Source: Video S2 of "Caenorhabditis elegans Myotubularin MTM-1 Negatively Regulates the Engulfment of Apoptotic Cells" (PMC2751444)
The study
The authors use living Caenorhabditis elegans embryos to ask what the lipid phosphatase MTM-1 (a myotubularin) does in the clearance of apoptotic cells, comparing embryos given control RNAi or mtm-1 RNAi.

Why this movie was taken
It is the control RNAi condition. The embryo is a ced-6(qx17) mutant, a weak loss-of-function allele with a mild engulfment defect, carrying smIs34 (Pced-1 ced-1::gfp). Green is CED-1::GFP, a transmembrane phagocytic receptor made in engulfing cells. The arrow was added by the authors and marks the dying cell being followed. There is one fluorescence panel. Embryos were mounted at the pre-comma or comma stage and imaged by confocal microscopy as z series of 20-25 sections, 1.0 µm apart; whether a single section or a projection is shown is not stated. Frames were collected every 1.5 min; the file has 9 frames. No clock or scale bar is visible in the frames provided.

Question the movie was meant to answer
How does the CED-1::GFP signal around the marked dying cell change over time, if at all, and how fast, in a control RNAi embryo?

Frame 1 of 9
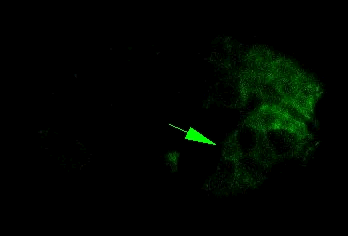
Engulfing cells in this embryo have made the phagocytic receptor CED-1::GFP, but they have not yet visibly gathered it around the marked dying cell. In *C. elegans*, neighbouring cells rather than dedicated phagocytes clear apoptotic cells. From other work, CED-1 recognises "eat-me" cues such as exposed phosphatidylserine, clusters where the engulfing membrane touches the corpse, and signals partly through the adaptor CED-6 to drive pseudopods around it. The receptor therefore outlines the forming phagocytic cup, and later leaves the phagosome as it matures.

Here CED-6 is weakened, so engulfment is mildly impaired but not abolished. Myotubularins remove the 3-phosphate from phosphoinositides, lipids that help organise membrane recruitment and trafficking. With MTM-1 left intact, this embryo supplies the baseline speed of receptor enrichment against which its depletion can be judged.

At this moment the receptor is spread diffusely through a group of cells at one end of the embryo, while most of the rest is nearly unlabelled. At the arrow tip, the edge of this group carries only faint signal, with no bright arc or closed ring. The rounded dark areas nearby could be nuclei, non-expressing cells or corpses; darkness alone does not identify them. Engulfment of the marked cell is probably at or before its earliest stage.

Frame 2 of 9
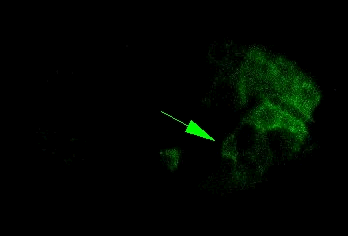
The engulfing cell beside the marked corpse may be starting to gather CED-1 at its surface, but it has not yet built a recognisable phagocytic cup. Over about 1.5 min, the diffuse receptor signal just beyond the arrow tip has resolved into a more compact patch with a sharper outer edge and a slightly brighter lower border. No arc or ring encloses a corpse.

If this is real recruitment, receptors diffusing or delivered to the contact site are probably being held there by ligand on the dying cell, and that clustering would normally precede pseudopod extension. The alternative is that the cell moved or changed shape within the imaged plane: the isolated CED-1-expressing cell farther from the group also looks broader and differently shaped, while the receptor elsewhere in the group stays diffuse. A gain this small could be either, so the start of engulfment cannot yet be timed from it; persistence or growth into a curved rim would support recruitment.

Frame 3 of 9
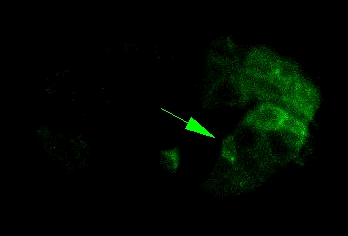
The engulfing cell at the arrow is now probably concentrating CED-1 there, although it has not formed a phagocytic cup. Over 1.5 min the receptor signal in the patch rose by about half, against about a fifth in the main expressing group and in the isolated cell, so most of the gain is local. The lower half is still about 1.7 times as bright as the upper half and now carries a small bright spot at one corner, but both halves gained in proportion. Local capture of receptor by ligand on a corpse would produce this, and the brighter end could be where the engulfing cell first touched it. The spot could mark where a pseudopod will start, or be receptor in a vesicle or two overlapping membranes.

The rest of the gain is not specific to this site. Faint cells have appeared elsewhere in the embryo and the whole group is somewhat brighter, so a change in focus contributes, and a cell sliding into the imaged plane could still mimic recruitment. The signal fills the patch instead of curving around a corpse, so about 3 min into the movie engulfment is, at most, at receptor clustering.

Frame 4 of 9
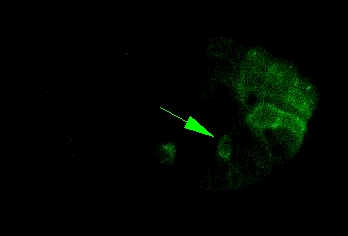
The CED-1-labelled structure at the arrow now looks more like a small, separate oval, with signal along its sides and lower end and a slightly dimmer upper middle. This could be an engulfing membrane beginning to spread around a corpse, but the signal is still patchy and, on average, as bright in the middle as at the edge, so there is no cup or ring. Earlier notes treated this patch as an engulfing cell; it could instead be receptor on membrane lying against or over the corpse itself.

The engulfing cell has kept the receptor it gathered by 3 min but has not visibly added to it. The oval dimmed by about a fifth, and so did the main expressing group, while the isolated cell dimmed slightly less, so the loss is mostly general and probably a change in focus. The bright corner spot has gone, so it was probably not a stable pseudopod-initiation site. The lower end remains nearly twice as bright as the upper, which keeps that end the likeliest place of first contact. About 4.5 min in, enrichment at the arrow is holding and still one-sided.

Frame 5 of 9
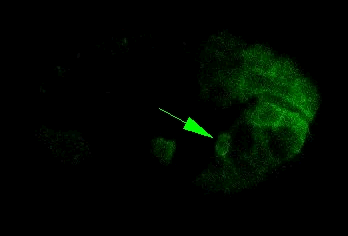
CED-1 has now spread more evenly over the oval at the arrow, as expected if the engulfing cell's membrane is extending from the lower end over the rest of the corpse. About 6 min in, the upper half has risen to roughly three quarters of the lower half's brightness, from about half 1.5 min ago. Parts of the outline show as a faint edge along the lower border and sides, but the middle is on average as bright as the edge, so there is no ring yet. A sheet of membrane seen partly face-on would look like this, and so would a receptor-bearing cell that fills the oval. Advance from the lower end would fit a pseudopod extending as fresh receptor binds ligand, with the remaining CED-6 activity or other engulfment signals probably driving it.

Brightness alone is weak evidence, because the oval and the main expressing group have brightened by similar amounts and faint cells have reappeared elsewhere, so a focal shift probably contributes. Distribution says more: the upper part gained by far the most. The isolated cell has become broader and has lost its bright patch. Below the oval, a faint strand of receptor connects its lower end with the expressing cells there, possibly the arm of the engulfing cell.

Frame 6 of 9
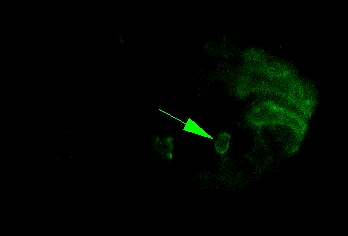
The engulfing cell now appears to have CED-1 most of the way around the marked corpse, as expected when pseudopods have nearly or fully wrapped it. About 7.5 min in, the filled oval has become a thin, nearly continuous ring, with the edge about 1.4 times as bright as the interior. The change is abrupt: 1.5 min ago edge and interior were equal. The ring is still uneven and strongest around the lower end, where receptor concentrated first.

The ring appeared mainly because the interior lost about a third of its signal while the edge lost only about a tenth, as the main expressing group dimmed by about a quarter. A general change in brightness cannot explain that contrast. Receptor is probably being held where the engulfing membrane touches ligand on the corpse, leaving less diffuse signal over the centre. The weak *ced-6* allele evidently still permits this.

A focal change remains a partial alternative, because the isolated cell has also lost central signal and now shows brighter edges with a spot at one corner. Unlike the marked oval, its outline is broken and irregular. The faint strand still joins the ring's lower end to the expressing cells below. A closed outline here would not prove that the phagosome has sealed in three dimensions.

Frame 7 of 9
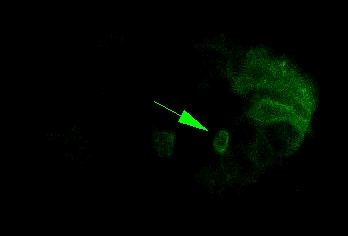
The engulfing cell is keeping CED-1 around the marked corpse, and the receptor layer has become somewhat denser and more complete. About 9 min in, the ring persists around a dimmer centre. Its signal has risen by nearly a fifth while the main expressing group rose by only about a twentieth, so the gain is mostly local. It is concentrated on the side facing that group, which was the weakest part of the ring 1.5 min ago and has about doubled. More receptor captured by ligand on the corpse would produce this, as would two closely apposed membranes where pseudopods meet.

Persistence is the stronger evidence. The isolated cell has lost its bright edges and corner spot and is again evenly filled, so its outline in the last frame was transient, whereas the marked ring has survived changes in its surroundings. That weakens a purely focal explanation.

The oval has kept its size and its elongated form, about 1.7 times as long as wide, so the membrane is not visibly tightening around the corpse. CED-1 shows no sign yet of leaving the ring, so the release expected during phagosome maturation has not visibly begun.

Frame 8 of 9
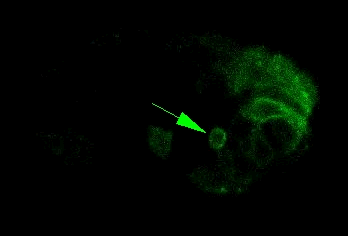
The engulfing cell still holds CED-1 around the marked corpse, and the wrapped corpse has rounded up. About 10.5 min in, the ring is about a sixth wider and a seventh shorter than 1.5 min ago, so its length is now only about 1.25 times its width, down from 1.7, and its dark centre is clearer. A rounded outline fits a corpse wrapped in closely applied membrane, since dying cells shrink and round up, although a corpse turning or a shift in the imaged level could contribute. Neighbouring large cells also show sharper CED-1 outlines around dark interiors.

The receptor remains strongest on the side facing the main group of expressing cells, as in the last frame. That bias is at least briefly stable and could mark overlapping pseudopods. The upper half of the ring is now as bright as the lower half, so the early bias toward the lower end has gone. The rim has brightened, but only as much as the expressing tissue, so receptor recruitment seems to have levelled off. No release of CED-1 is visible.

Along the outer surface of the cells below the ring, CED-1 has newly appeared as a bright line with spots. This is probably the edge of a surface cell, perhaps epidermal, coming into the imaged plane, and it shows that receptor can look concentrated without a visible corpse.

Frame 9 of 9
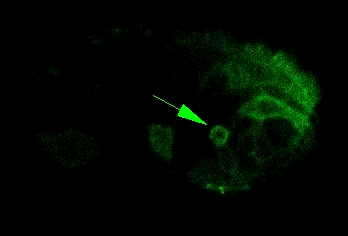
The engulfing cell has now distributed CED-1 more evenly around the marked corpse, completing the clearest ring of the movie at about 12 min. The corpse is nearly circular, with length about 1.15 times width, and its small centre is dark. The side facing away from the main expressing group has partly filled in, chiefly in its upper part, but it remains the weaker side. The rim is about a seventh brighter, yet the expressing group and the isolated cell brightened by at least as much, so this is redistribution more than fresh recruitment.

A faint strand of receptor runs from the ring's lower end toward the expressing cells below. It has stayed attached to that end through earlier frames, and that is where receptor first concentrated, so it is probably the arm of the engulfing cell and places that cell's body below. An overlying cell is less likely but not excluded. The bright line along the outer surface of those cells has strengthened, without a corpse visible there.

In this control embryo, then, CED-1 went from no clear enrichment to a one-sided patch by 3 min and a nearly continuous ring by 7.5 min, which then rounded and evened out. The movie ends with CED-1 still on the ring, so neither sealing nor receptor release can be timed.

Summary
In *C. elegans*, neighbouring cells engulf apoptotic cells. From other work, CED-1 clusters where engulfing and dying cells touch, becomes enriched on the extending pseudopods and forms a ring once engulfment is complete (PMC6107108); the full-length receptor later leaves the maturing phagosome. It signals partly through CED-6. MTM-1 removes the 3-phosphate from phosphoinositides and lowers PtdIns(3)P on phagosomes (PMC3260314). It should be intact here, so this embryo gives the baseline in a weakened *ced-6* background.

At 0 min, engulfing cells carried diffuse CED-1, without enrichment at the marked corpse. By 3 min a one-sided patch had formed there, brightening more than the surrounding tissue. By 6 min receptor had spread more evenly over a filled oval, with no dark centre. By 7.5 min this was a thin, nearly continuous ring. The ring gained receptor on the side facing the main expressing group at 9 min, rounded up at 10.5 min and was most even at 12 min. Engulfing membrane probably spread around the corpse from its lower end while ligand held the receptor there. CED-1 had not visibly left by the end.

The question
CED-1::GFP changed from diffuse signal to a patch, a filled oval and then a ring. Enrichment began between 0 and 3 min, and the ring appeared between 6 and 7.5 min, when edge and interior went from equally bright to a ratio of about 1.4. From the first frame the ring took about 7.5 min; from clear enrichment it took about 4.5 min, give or take a frame at each end. Frames 7 to 9 show persistence, with edge to interior reaching about 1.7 and length to width falling from 1.7 to 1.15. Relative to the tissue, the rim gained little after 9 min.

The movie answers partly: the redistribution is clear, but its rate is approximate, because focus and brightness vary and frames are 1.5 min apart. A ring in this view does not prove sealing. The companion control movie (Video S3) opens on what appears to be this movie's last image, and its ring lasts through all 18 frames, about 17 min at the stated spacing, so release came later than this movie covers. In the companion *mtm-1* RNAi movie (Video S1), a ring went from absent to a partial arc by 1 min and nearly closed by about 3 min, faster than here, but one corpse per condition at different sites cannot establish MTM-1's effect.

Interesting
1. CED-1 was uneven around the corpse, stronger at the lower end until 9 min, then toward the expressing group, before becoming more even. One engulfing cell might extend unequal pseudopods, or two cells might contribute. Confidence is low to moderate; mosaic CED-1 labelling with a second membrane marker and faster z-stacks could distinguish these.

2. Faint receptor signal ran from the corpse's lower end toward the expressing cells below, from the first frames to the last, and the companion control movie shows it stretching further. It is probably the engulfing cell's arm, reaching the end where receptor first concentrated. Confidence is moderate; three-dimensional reconstruction or single-cell photoconversion could trace continuity.

3. The isolated CED-1-expressing cell grew about threefold in visible area into a broad, angular profile, yet formed no lasting ring. It may have spread or moved into the imaged plane; it keeps extending along the embryo's surface in the companion movie, so it is probably an epidermal cell. Its brief edge spot, and the bright line on the surface cells after 10.5 min, show that CED-1 can look concentrated without a visible corpse, so a lasting closed ring is better evidence of engulfment than brightness. A corpse-surface marker such as a phosphatidylserine sensor, with volume imaging, could test this.

